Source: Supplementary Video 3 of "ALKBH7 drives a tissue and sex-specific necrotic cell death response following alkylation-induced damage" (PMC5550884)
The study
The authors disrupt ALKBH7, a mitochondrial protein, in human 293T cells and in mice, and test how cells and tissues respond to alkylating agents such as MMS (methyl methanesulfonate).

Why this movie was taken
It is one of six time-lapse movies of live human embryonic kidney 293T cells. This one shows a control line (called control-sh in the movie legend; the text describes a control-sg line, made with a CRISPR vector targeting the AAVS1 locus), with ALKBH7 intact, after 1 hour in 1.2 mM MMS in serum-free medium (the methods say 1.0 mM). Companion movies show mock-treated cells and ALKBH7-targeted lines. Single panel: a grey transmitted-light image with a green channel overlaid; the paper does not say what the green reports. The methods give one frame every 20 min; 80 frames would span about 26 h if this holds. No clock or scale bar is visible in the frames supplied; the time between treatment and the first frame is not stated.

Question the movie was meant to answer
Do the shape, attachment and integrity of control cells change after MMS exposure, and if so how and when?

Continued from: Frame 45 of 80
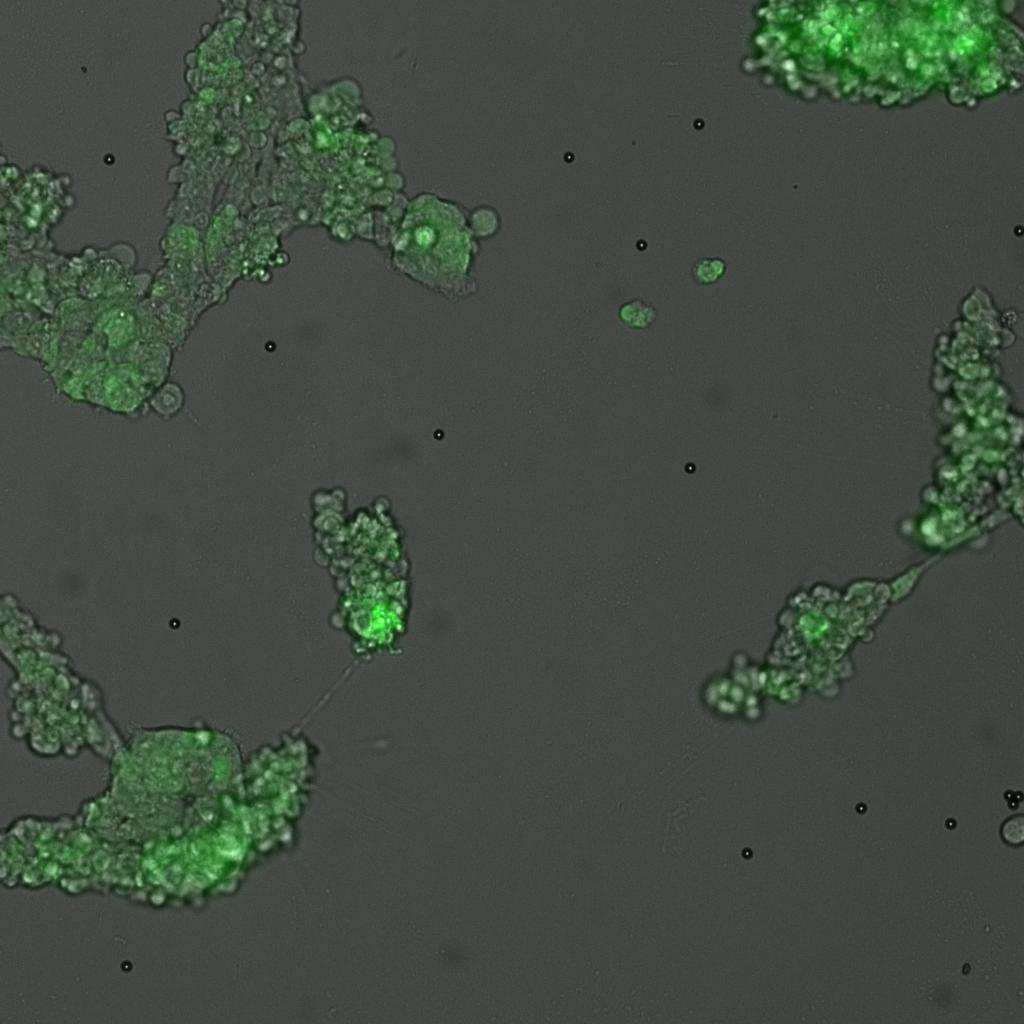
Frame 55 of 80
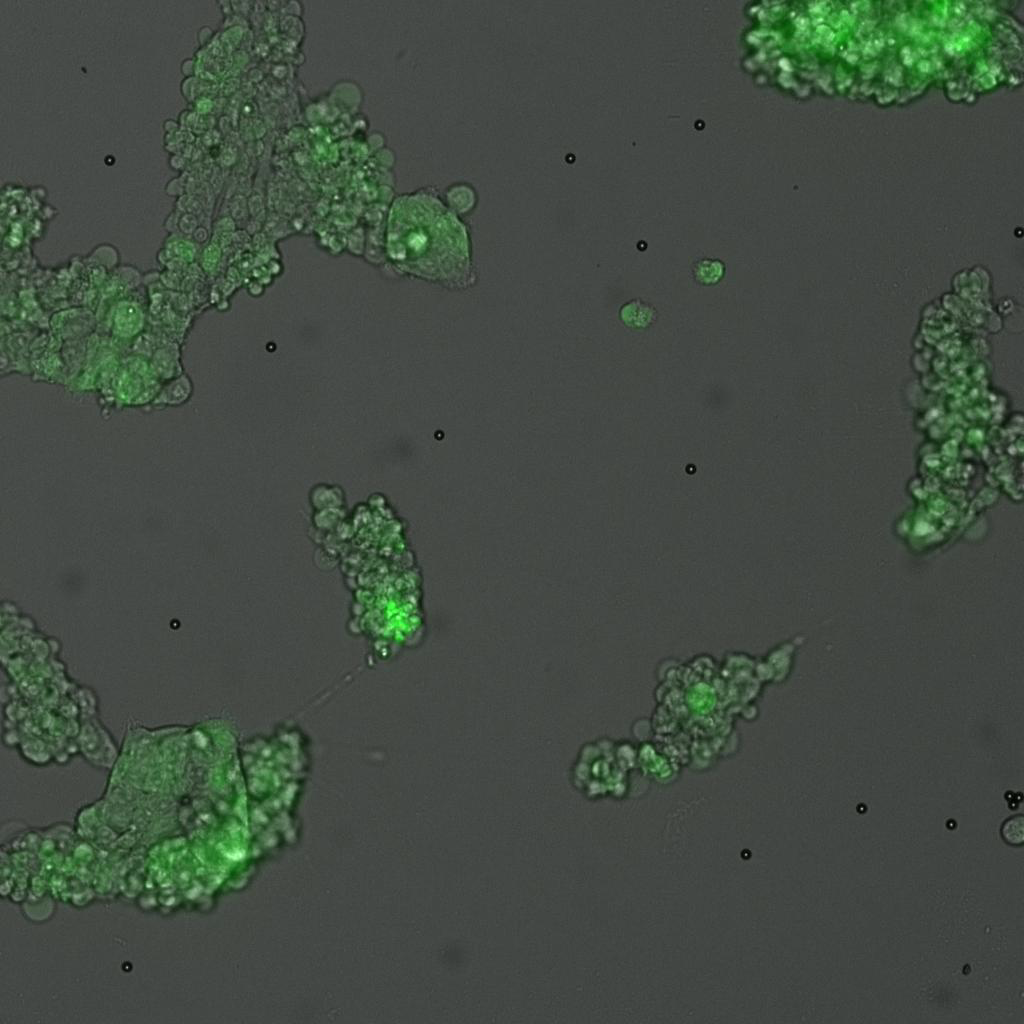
The weakly anchored control cells lose another connection, then largely stop moving, over about 3.3 hours if the 20-minute interval holds. The diagonal strand slides away faster as its neck draws out into a fine thread; the thread parts, and the strand then stays almost still. Residual tension, elastic recoil or fluid drift could have moved it. Its tip also comes into focus with the rest, so it has probably settled onto the dish, where weak contact may hold it.

The upper-left island's lower corner still pulls inward, and its side cell moves slightly towards the island with its attached round body intact. The lower-left dome instead becomes angular with straighter edges, suggesting that tension remains between its surviving attachments, while a large smooth bleb appears beneath the island's outer arm.

The diagonal strand's bright cell keeps its compact, round fluorescent body, so it has not emptied. Large smooth blebs show that the membrane can still enclose fluid, and the clusters persist without clear rupture. That is slow injury rather than lysis, but it does not identify the death pathway.

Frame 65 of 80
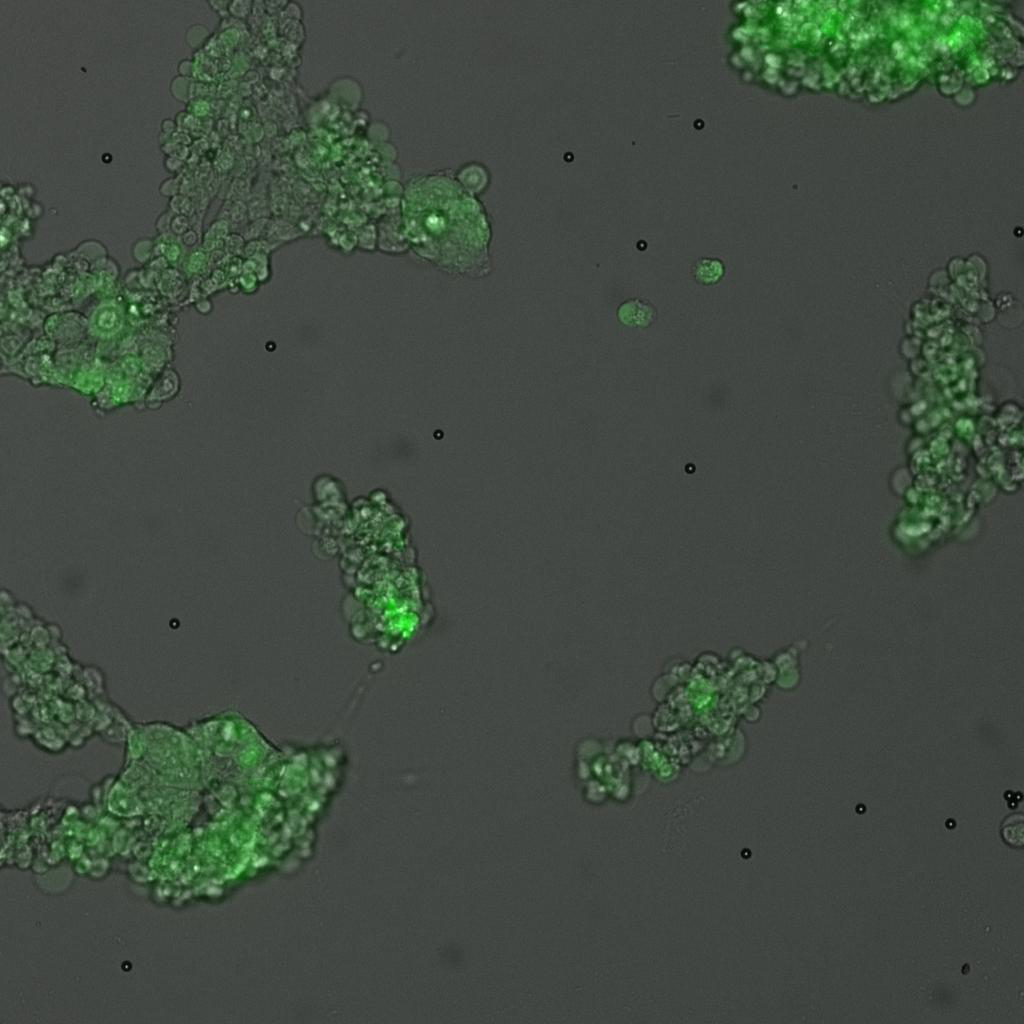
The control cells are still redistributing mechanical tension through their few remaining attachments, over about 3.3 hours if the 20-minute interval holds. The lower-left dome changes most: its straight edges become concave between bulging lobes, while the blebbed arm facing the diagonal strand swings outward, slowly at first and then faster. The arm carries its end of the thread to the central strand with it, while that strand barely moves. Contractile cortex pulling between surviving anchors would scallop the dome like this, but failing adhesions and elastic relaxation could move the arm without much new ATP.

The upper-left island also spreads apart: its side cell moves outward, reversing its earlier inward shift, while the lower corner moves the opposite way. Shared tension or drift could explain both movements.

Several pale, rounded blebs persist on the strands and islands, which suggests failed retraction, and a round cell at the field's far edge begins to raise a pale dome over its granular contents. The diagonal strand and isolated bodies stay put. I see no clear wholesale rupture, although small membrane leaks could escape detection.

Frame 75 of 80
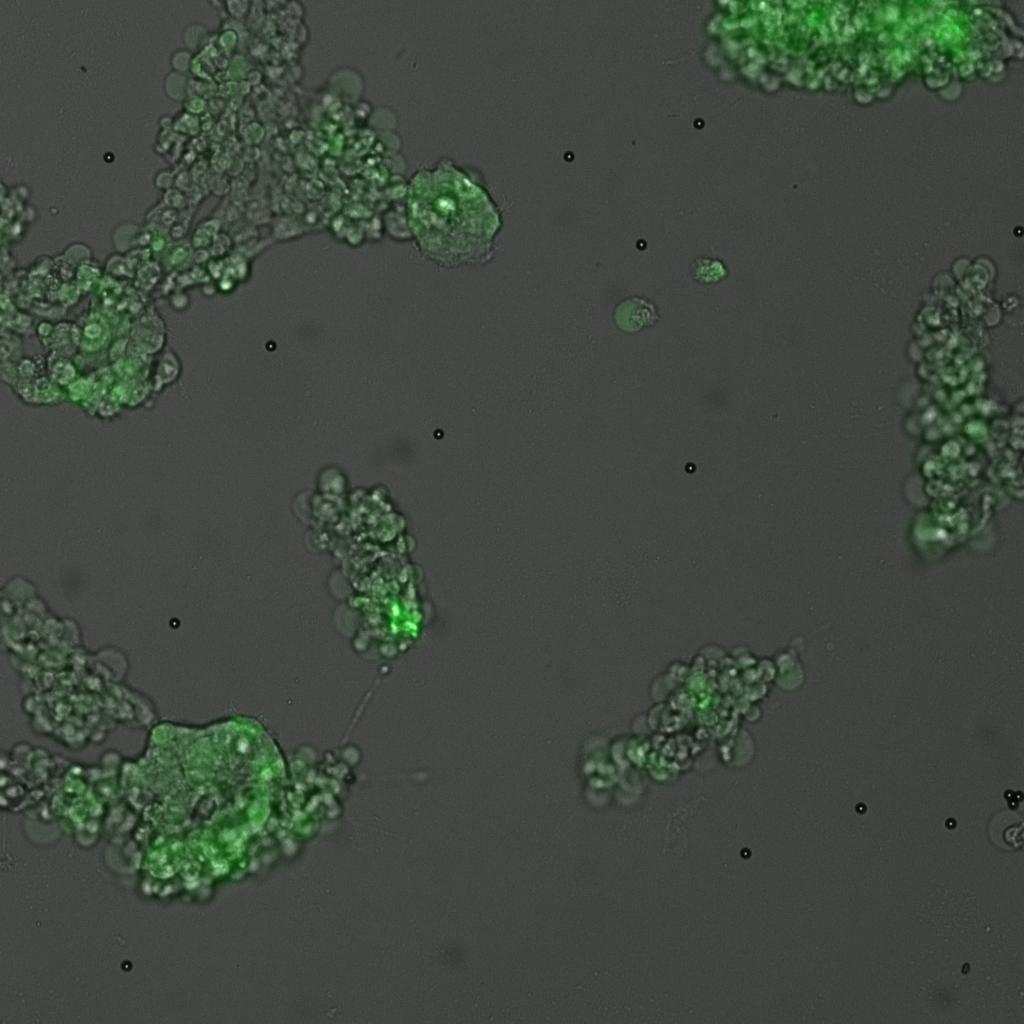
Local swelling is joining the slow blebbing in some control cells, over about 3.3 hours if the 20-minute interval holds. One isolated body and a cell at the field's far edge push out large, pale, smooth blebs beside compact granular contents. The isolated body gains roughly 40% in area while its total fluorescence holds nearly constant and its peak falls, so its contents are being diluted rather than lost. That suggests water entry beneath a membrane that has left the cortex but still retains the reporter, perhaps a stage before rupture in secondary or programmed necrosis. The other isolated body keeps its size, so this is not a focus effect, and pale blebs also stand out on the central strand and upper-left island.

The upper-left island's side cell draws in its pointed tail and rounds up, and its advancing margin comes to overlap and partly hide its attached round body.

The lower-left dome loses its scalloped outline: its upper edge flattens, its side bulges outward, and its corner pulls inward, drawing the adjoining blebbed strand into a taper. Releasing anchors under residual tension could do this. The island's lower corner becomes more blebbed as its smooth area shrinks. Most blebbed bodies still persist, so wholesale lysis remains absent.

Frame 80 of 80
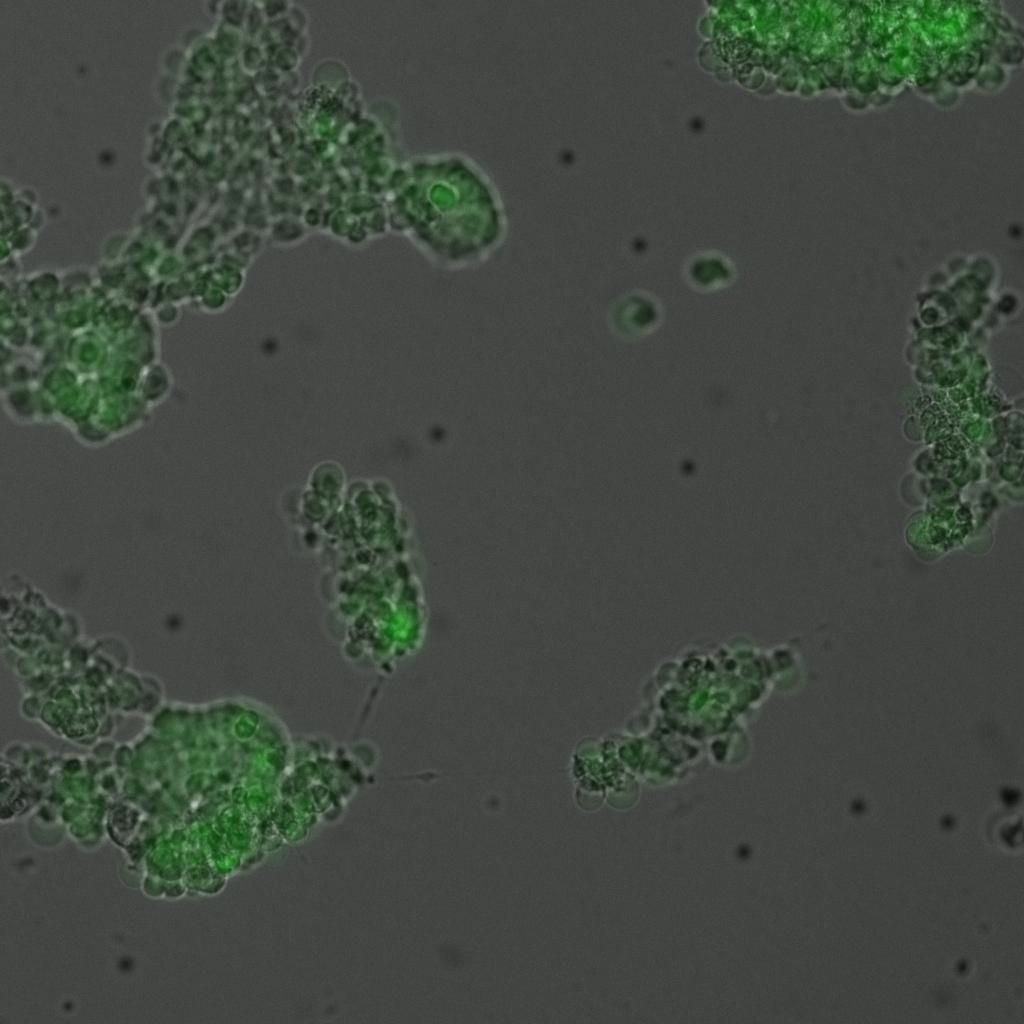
The control cells end the movie as anchored, heavily blebbed clusters that reshape slowly, over about 100 minutes if the 20-minute interval holds. The upper-left island's lower cell group narrows its internal gap early, pulls its side margin in and pushes its base outward, so tension or drift still acts there. The side cell's round body shows once more at its margin, shrinks to a bright bead within one interval and is then gone; it may have collapsed, been shed or been drawn in, while the cell itself keeps its fluorescence. The blebbed strand above the lower-left dome blunts its taper against the dome, and the thread to the central strand holds.

Focus jumps late, so the dome's softer outline and the new fluorescent rings are not evidence of swelling or nuclear change. Many blebs there have continuous rims, so gross bursting remains absent, though leakage cannot be excluded.

The companion ALKBH7-depleted lines stay spread after the same MMS dose, so this collapse depends on ALKBH7, which alkylation-induced necrosis requires [PMC7442491]. Blebbing is not a fixed mark of that pathway: mouse L929 cells killed by another alkylator necrosed without apoptotic blebs [PMC3889832]. A permeability dye, ATP and caspase measurements would be needed to name the death mode.

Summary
Adherent 293T cells hold their shape by balancing actomyosin tension against adhesion to the dish and neighbours. MMS methylates DNA; in other work, repair-linked PARP1 overactivity can drain NAD and ATP, and ALKBH7 is required for the necrosis that alkylation induces [PMC7442491]. Times assume 20-minute intervals from frame 1, so time since treatment is unknown.

At first most control cells lie flat in islands and strands. By about 3.7 h (frame 12) they have closed gaps and drawn in their margins, and one cell has blebbed. By 5 h (frame 16) the narrow strands contract and bleb; by 6.7 h the branched strand has collapsed and a thread between two groups has snapped. Blebbing dominates by 8.7 h, when the cells cover roughly a quarter less of the field, and reaches most of the upper-left island by 11.3 h (frame 35). Until 26.3 h (frame 80) the blebbed clusters mostly persist, drifting and reshaping on weak attachments, and some late blebs swell large and pale. A few cell groups stay smoother. The ATP state and death pathway are inferred, not seen.

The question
Yes: control cells change markedly after MMS exposure. They compact and retract first (frames 2 to 12), bleb from the strands inward (16 to 35), then persist as weakly anchored, blebbed clusters (45 to 80). Attachment weakens as strands shorten and slide and threads part, but most clusters stay on the dish. Gross bursting is not seen, although small leaks would escape detection.

The companion movies sharpen the cause. Mock-treated cells in serum-free medium spread and fill the field without this blebbing, so MMS drives the change. Two other MMS-treated control populations collapse in the same way, while both ALKBH7-depleted lines stay spread and expand, so the collapse depends on ALKBH7. Each condition is one field. Shape still cannot separate apoptosis from programmed necrosis; permeability, caspase and ATP measurements would.

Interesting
First, the lower-left dome and the upper-left island's side cell stay largely smooth while neighbours bleb (frames 35 and 55), and remain smoother at frame 78. They may be less damaged or better anchored, or may lack the ATP to bleb. The difference is clear; its cause is a guess. Live ATP and permeability sensors, with DNA-damage staining afterwards, could separate these.

Second, one isolated body balloons between frames 65 and 75, gaining roughly 40% in area while its total fluorescence stays nearly constant. Its contents are diluted rather than lost, which suggests water entry behind a still-retaining membrane. A permeability dye and faster imaging would show whether this stage precedes rupture. I am fairly sure of the swelling, less so of its meaning, since this body may be a fragment and the reporter is unidentified.

Third, a thread between the central strand and the lower-left island is visible from frame 1 to frame 80, although the cells at both ends bleb. It could be a surviving cytoplasmic bridge or an inert membrane remnant; I am fairly sure of its persistence, not its nature. Actin and tubulin labelling, photobleaching and laser cutting would show whether it is continuous and tense.

